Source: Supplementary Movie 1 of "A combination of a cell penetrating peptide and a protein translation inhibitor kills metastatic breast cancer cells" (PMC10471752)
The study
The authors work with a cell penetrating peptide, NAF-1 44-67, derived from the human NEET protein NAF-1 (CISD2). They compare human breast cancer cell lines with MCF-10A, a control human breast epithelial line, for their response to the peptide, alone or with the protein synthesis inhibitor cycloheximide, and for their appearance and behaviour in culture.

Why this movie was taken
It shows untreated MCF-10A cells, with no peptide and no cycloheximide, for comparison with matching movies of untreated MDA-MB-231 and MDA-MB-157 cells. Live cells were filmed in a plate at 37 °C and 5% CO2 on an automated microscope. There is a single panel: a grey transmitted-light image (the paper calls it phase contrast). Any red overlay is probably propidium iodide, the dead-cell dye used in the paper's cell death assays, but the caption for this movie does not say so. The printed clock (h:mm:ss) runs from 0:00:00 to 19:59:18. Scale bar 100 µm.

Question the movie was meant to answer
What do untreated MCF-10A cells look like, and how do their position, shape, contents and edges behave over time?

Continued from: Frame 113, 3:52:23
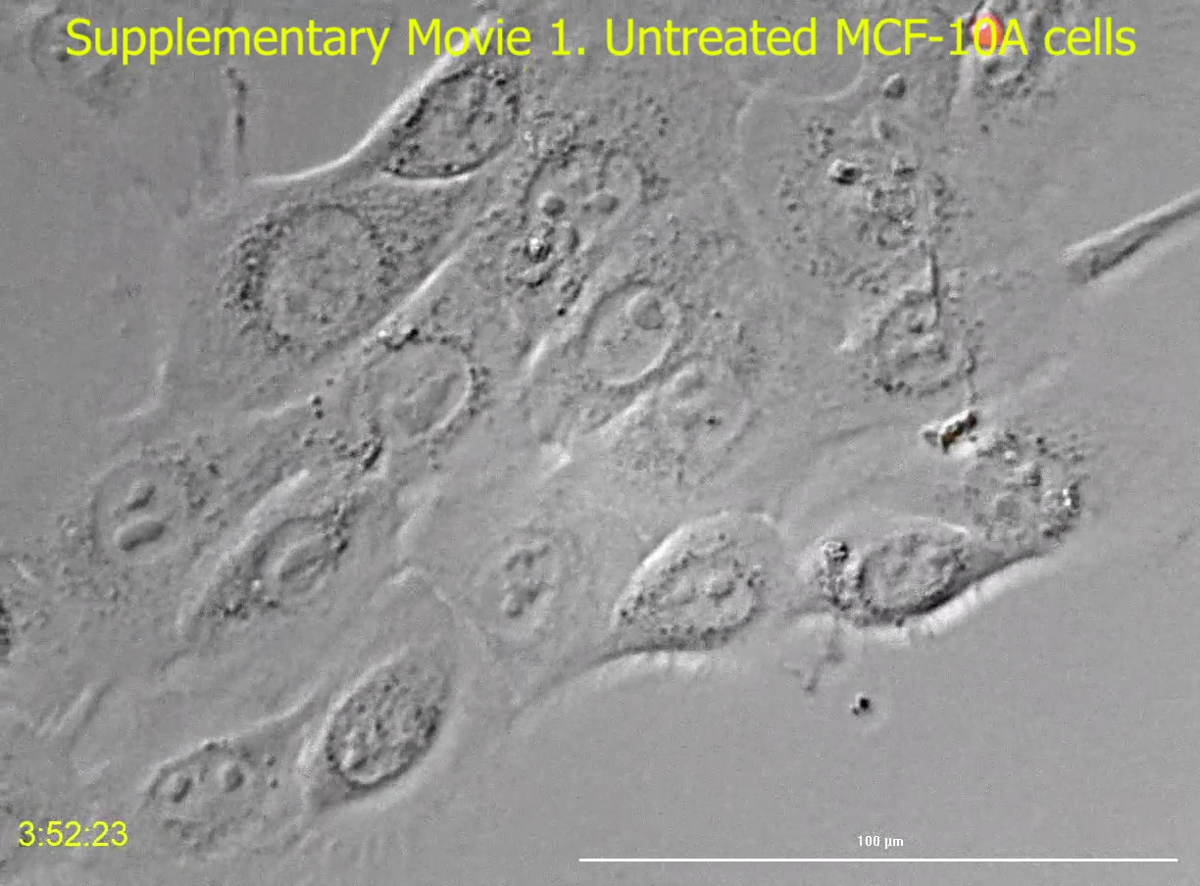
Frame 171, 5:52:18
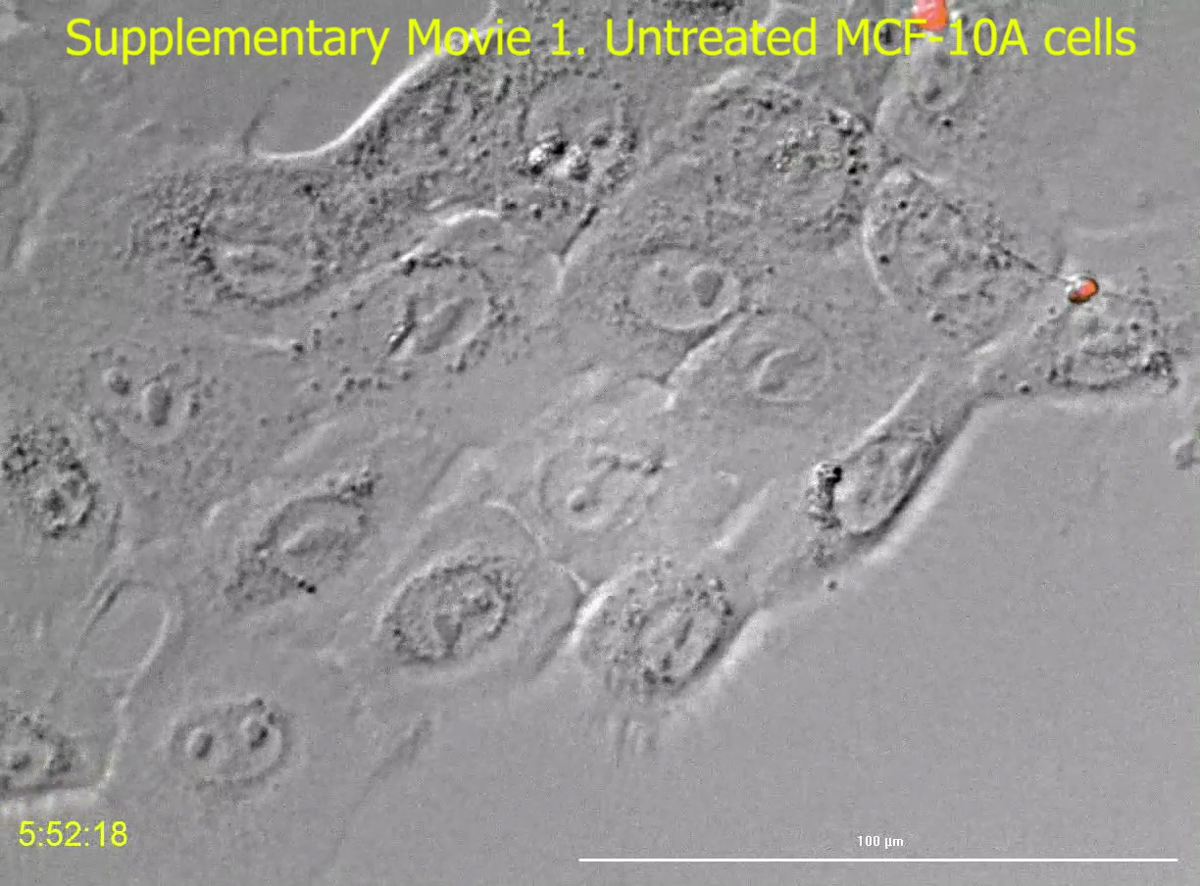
The MCF-10A cells along the open side run a protrusion–retraction cycle while the resealed gap stays closed. The edge cell carrying the vesicle cluster flattens by 4:32. By then its lower neighbour has already pushed out a thin lamella with a ruffle-like rim, reaching roughly 30 µm beyond the nucleus and still extended at 4:52. This lower lamella withdraws first. Between 5:32 and 5:52 the vesicle-bearing cell also narrows abruptly, leaving a taut margin toward the upper-right cell. Probably actin pushed the lamellae out, adhesions failed to hold, and myosin II straightened the edge; fibres below the lower cell fit retraction. The vesicle cluster stays beside the nucleus throughout.

Farther along the edge, a steep spindle-shaped cell flattens and moves about 20 µm into the patch, forming a visible seam, either a junction or an overlap.

The compact clump is labelled by about 3:55 and travels about 25–30 µm with its thread and the upper-right cell, as a permeable fragment or adherent debris under tow would. A separate labelled spot, 3–4 µm wide, appears on the granule-rich cell behind the thread at about 4:40 and fades by 5:15. It is far smaller than a nucleus and the cell stays spread, so it could be nucleic-acid debris on or inside the cell; no nucleus is labelled.

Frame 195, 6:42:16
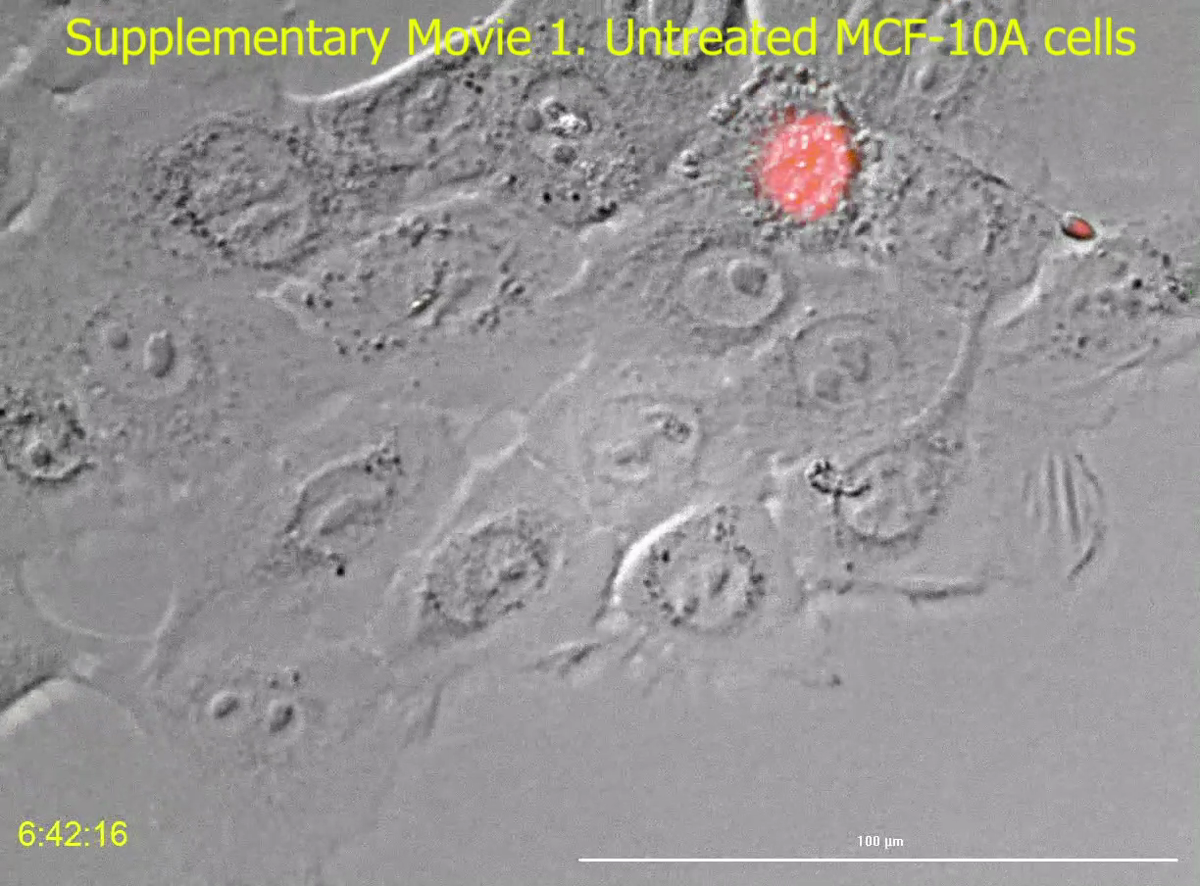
One MCF-10A cell dies: the granule-rich cell behind the thread loses its membrane barrier, the first convincing death in this untreated field. This is the cell that carried a small labelled spot more than an hour earlier, but nothing shows that the two are linked. A new labelled speck lies over its nucleus by 6:25; by 6:34 signal covers much of the nucleus, and by 6:42 all of it. If the label is propidium iodide, dye is entering through a leaky plasma membrane and binding nucleic acid. The cytoplasm coarsens into a granular collar, yet the cell does not visibly bleb, fragment or round up first. That favours lytic death over classic apoptosis, although the trigger is unknown. Neighbours stay spread and unlabelled, so one death says little about the culture's health.

Meanwhile the vesicle-bearing edge cell spreads again. Its steep outer side flattens by 6:17, and a thin lamella advances to roughly 30 µm beyond its nucleus, where parallel ridges, probably actin ruffles, gather by 6:34. This supports repeated protrusion–retraction. Its lower neighbour instead steepens its inner margin, probably under tension.

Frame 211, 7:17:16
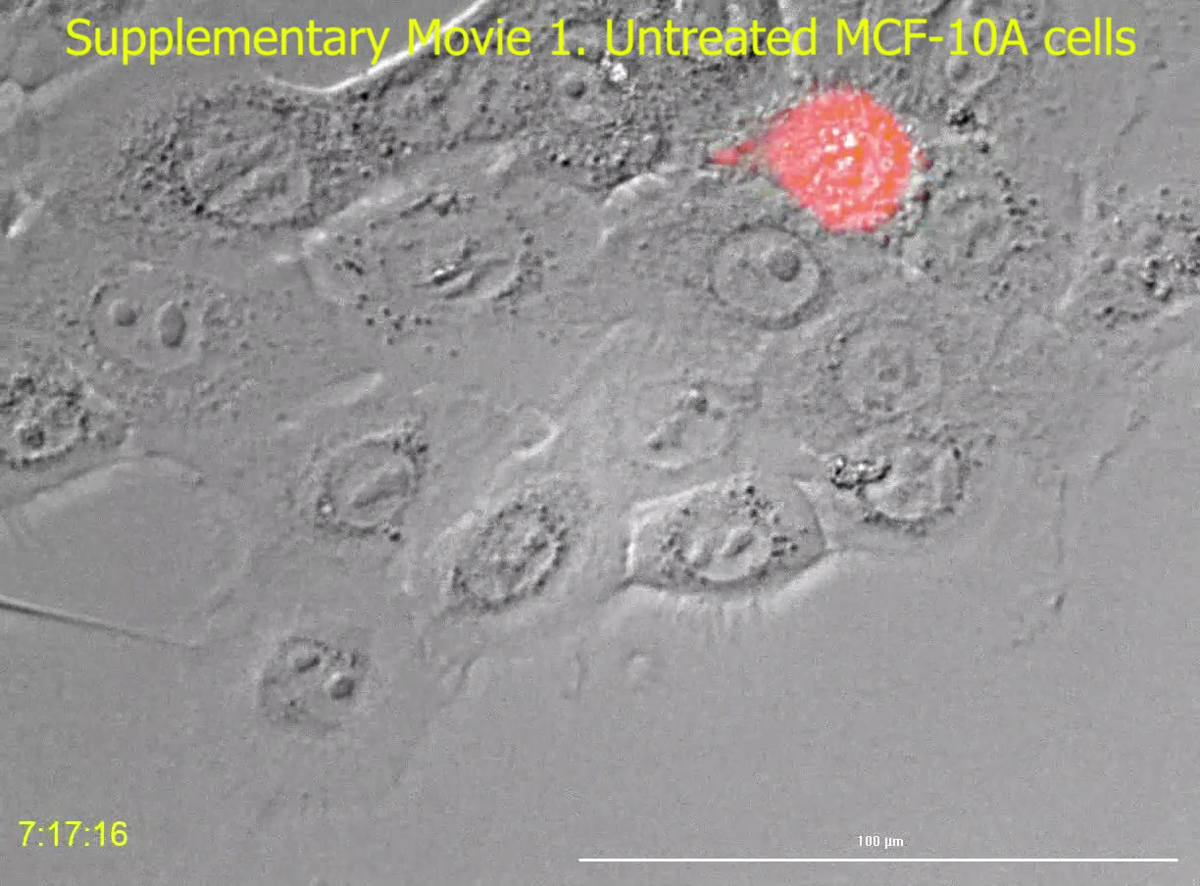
The dead MCF-10A cell becomes one labelled mass, and neighbours appear to move into its space. Its labelled area grows from about 17 to 25 µm wide, mostly before 7:00, while the unlabelled part of its granular collar shrinks; a short labelled tail is clear by 7:17. If the label is propidium iodide, dye probably now also reaches cytoplasmic RNA, or nucleic acid has leaked out, although nuclear swelling or brighter glow could contribute. Without nuclear shrinkage or fragmentation, lytic death remains likelier. The unlabelled neighbour below raises a margin toward the shrinking collar by about 7:07, perhaps replacing lost contacts.

The towed fragment loses its label by about 7:05, probably as nucleic acid degrades or leaks away, and lengthens along its thread as it moves inward. At 7:17 fragment and thread are gone and a compact, unlabelled clump sits near the thread's inner end, so the strand probably recoiled when its outer hold failed.

The vesicle-bearing edge cell loses its ruffles but keeps a thin lamella, and the taut margin above it flattens. Its lower neighbour does the opposite, steepening into a lens shape above fine, probable retraction fibres, so tension and spreading remain local to each cell.

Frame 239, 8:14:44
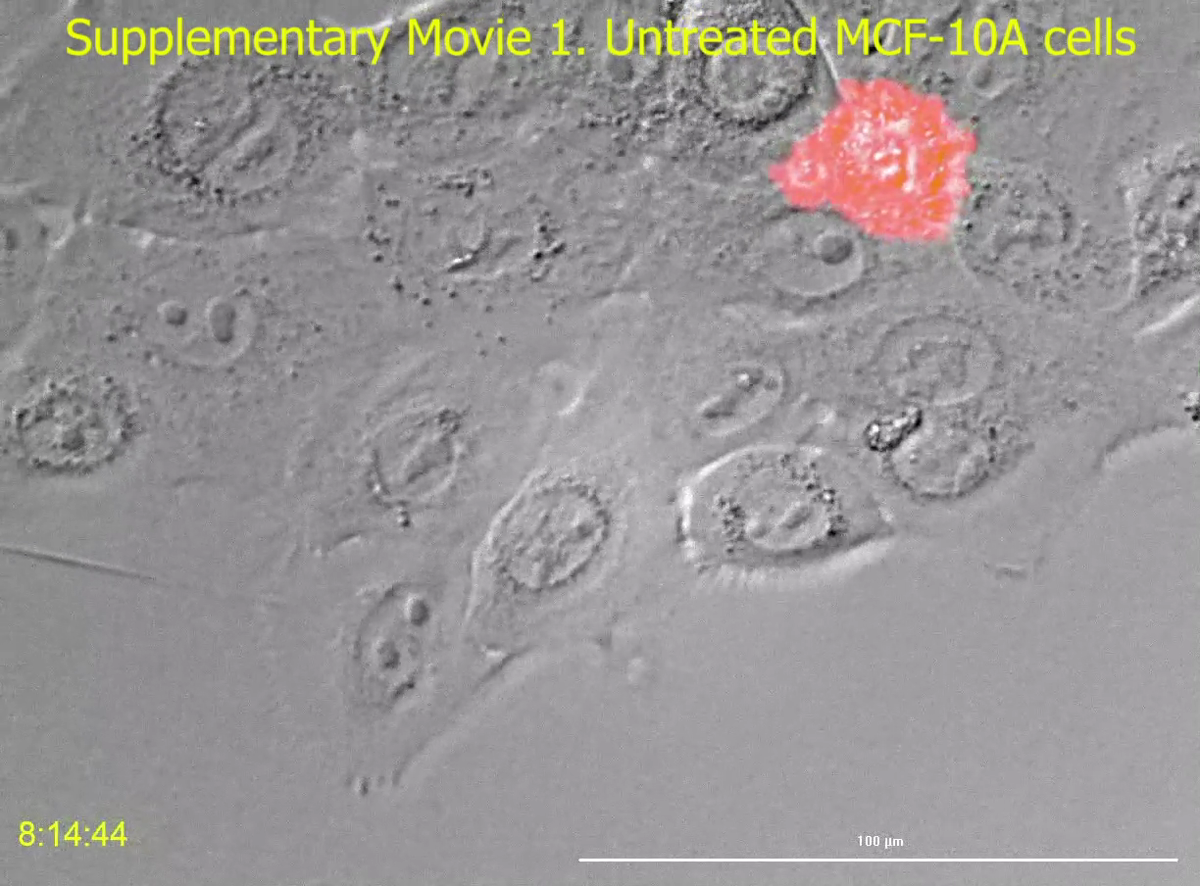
The dead MCF-10A cell stays between its living neighbours, which press against it and carry it along. Its labelled tail shortens into a blunt lobe by 7:27 and its outline turns knobbly. The labelled area does not shrivel: it grows from an equivalent width of about 24 µm to 28 µm and now covers nearly all of the granular collar, so the collar's earlier loss was probably dye spreading rather than collapse. The nucleus below comes several micrometres closer and flattens where the corpse meets it, which suggests the neighbour is wedging beneath. From about 7:44 a taut line appears above the corpse, beside a granule-rich cell moving in. Epithelia often extrude dead cells this way, but no extrusion is visible yet.

Cells along the lower edge also shift inward and sideways by roughly 7–10 µm. The lowest cell's nucleus elongates and moves about 13 µm toward the patch as its lamella retracts to a concave edge with a pointed, still-anchored tip, probably under myosin II tension. The vesicle-bearing cell loses its outer lamella and its vesicles compact. The upper-left steep margin flattens, so spreading continues there.

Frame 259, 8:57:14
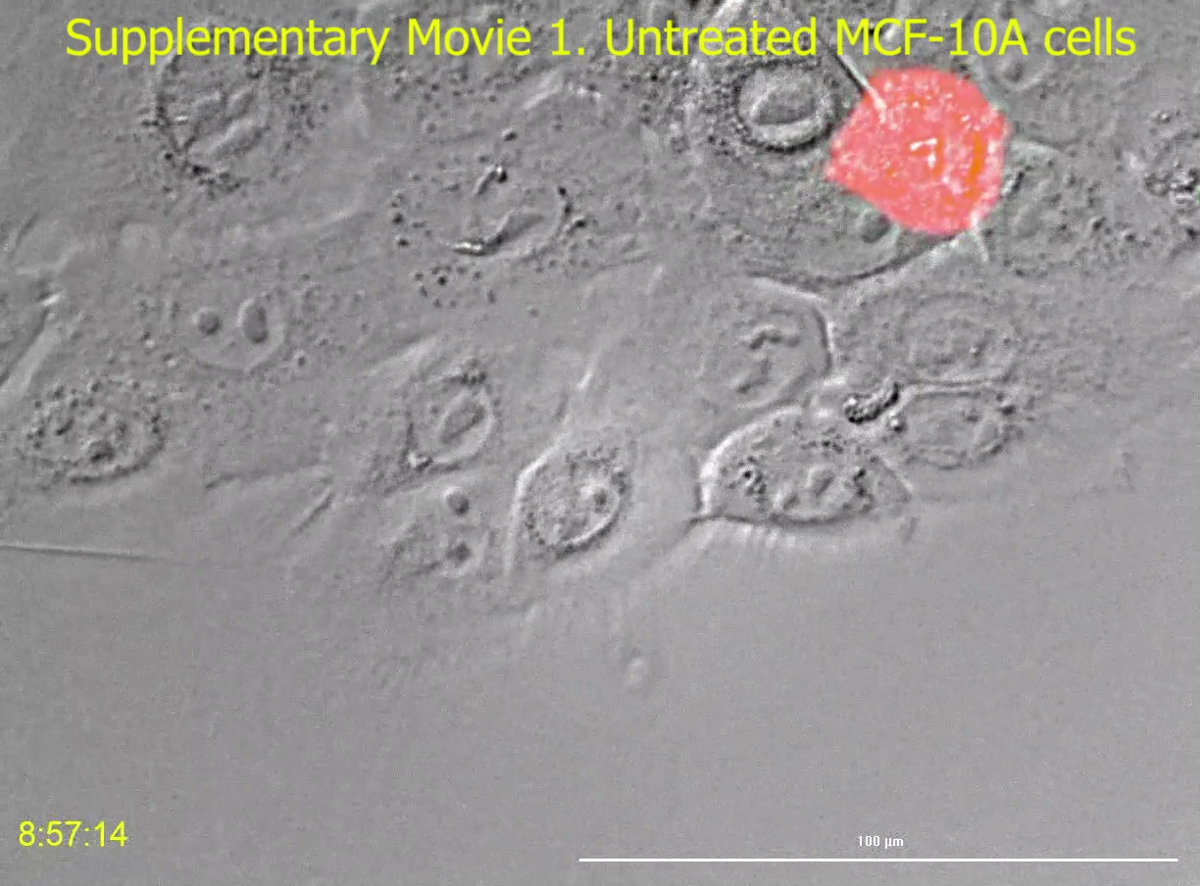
The MCF-10A cells pull inward from the open side, and borders inside the patch become taut. The lowest cell's anchored tip fades by about 8:34 and is lost by 8:42; its nucleus ends roughly 20 µm farther inward, so the rear, no longer held, probably followed by myosin II contraction. The lens-shaped cell shifts inward too, trailing fibres.

Behind them, the cell with the curved nucleolus gains a sharp, angular border, faint at first and clear by 8:34. Another border straightens below the corpse and reaches its lower tip. Contractile actin at cadherin junctions could produce this, as could steep overlapping margins.

The corpse moves about 7 µm sideways with its neighbours, its tail shortening and its knobbly outline smoothing. Lacking working metabolism, it is probably being reshaped by neighbours. The nucleus below now lies partly hidden by it, strengthening the wedging idea, but no ring encloses the corpse and it has not been expelled. No other nucleus is labelled.

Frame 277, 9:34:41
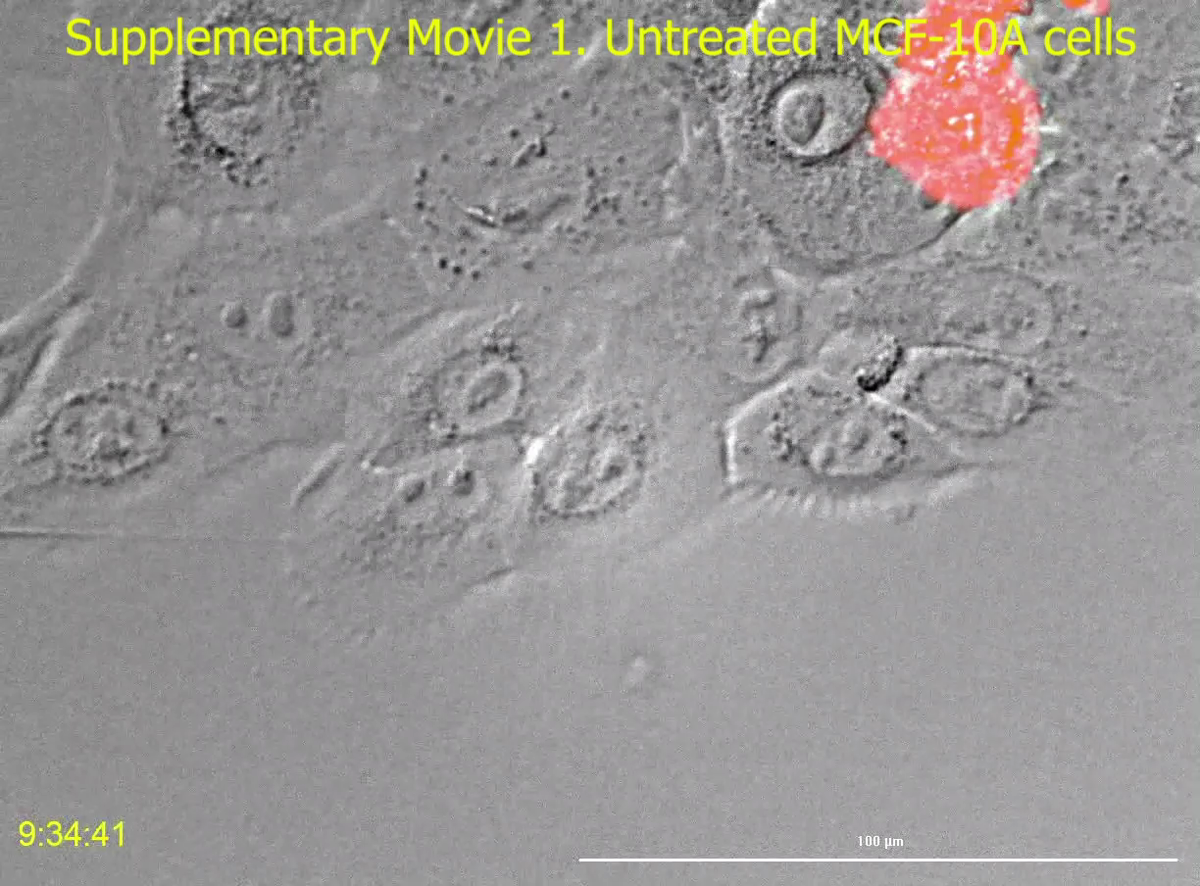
The MCF-10A cells renegotiate their borders: one taut border relaxes while others sharpen nearby. The angular edge of the cell with the curved nucleolus breaks up from about 9:09 and mostly flattens by 9:22, and its nucleus narrows. Its neighbour may be spreading over it as local tension falls. Meanwhile the lens-shaped cell loses its pointed outer tip by 9:09, becomes polygonal and gains a straight border toward the vesicle-bearing cell by 9:34. The parallel fringe along its free edge could be retraction fibres or ruffles. To the side, another steep margin shortens as a thin lamella spreads outward, so protrusion continues too.

The corpse shifts about 7 µm, and the nucleus below it slips almost wholly out of sight: its round nucleolus, still outside the corpse at 9:22, lies at the label's edge by 9:34. Corpse and living cell therefore overlap, most simply with the adherent neighbour beneath. In other epithelia, neighbours crawl under a dying cell before expelling it (PMC7810754). More label appears along the field's upper edge, faint at 9:09 and touching the corpse by 9:14; a second dead cell or displaced debris could explain it. Unlabelled neighbours stay spread, so permeability is not spreading through the visible patch.

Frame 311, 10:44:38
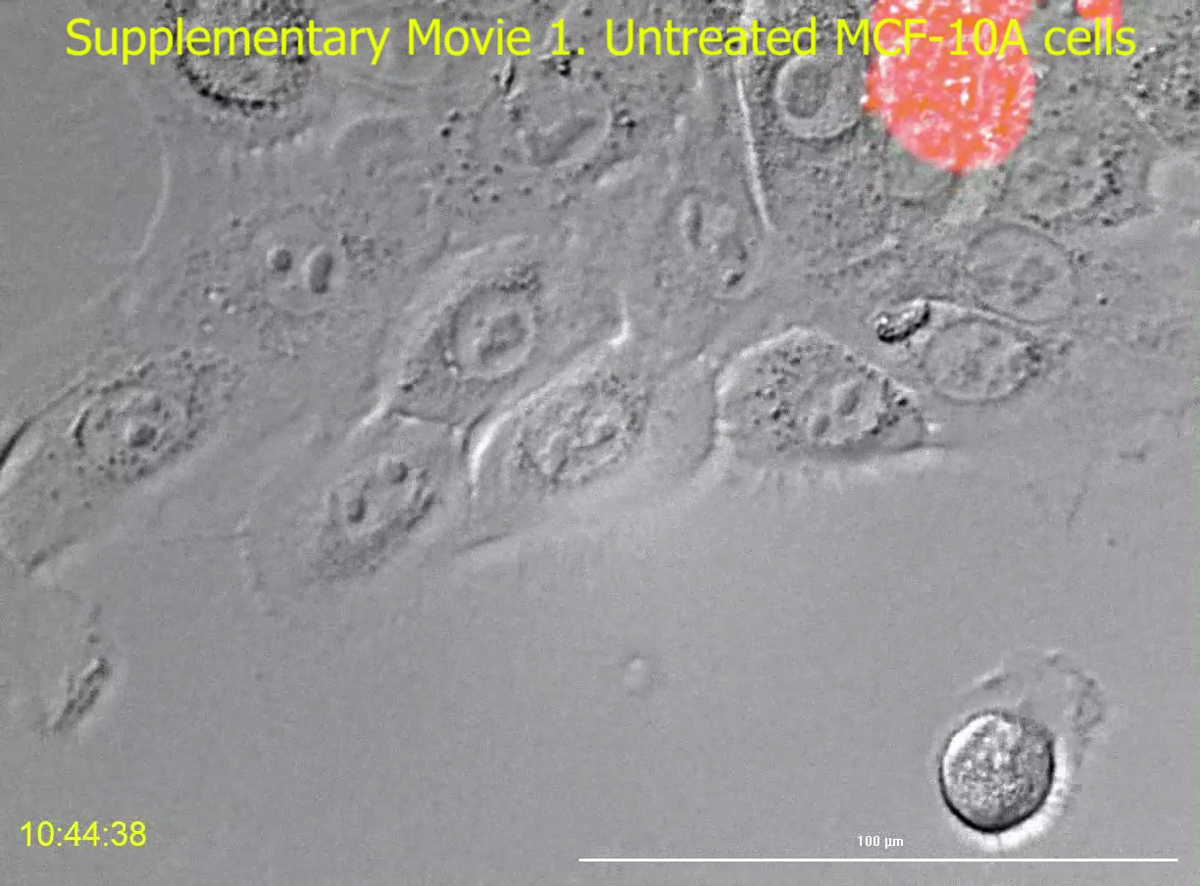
An unlabelled cell crawls into the open space at the lower right, keeping an almost spherical body behind a thin lamella. Its ruffled edge appears by 10:09 and its body by 10:12; from 10:22 the body moves about 20 µm in 22 minutes while the lamella shortens to one side. Probably the lamella grips the substrate while actomyosin hauls the body forward. The retained lamella and travel make mitotic rounding less likely, though no chromosomes are resolved. Absence of label argues against membrane rupture.

Along the patch, the lens-shaped cell extends a ruffled lamella about 15 µm outward at 10:09, but withdraws it by 10:22. Its other neighbour's thin margin meets it around then, making a steep border, either a junction or an overlap. A taut line nearly 40 µm long also develops beside the granule-rich cell touching the corpse, while that cell's curved lower margin flattens, so tension moves between borders.

The corpse shifts about 6 µm and now lies over the nucleus it had begun to hide: a round body, probably that nucleolus, shows through the label near its lower margin. A living cell thus occupies the same patch of dish, although the corpse has not come away.

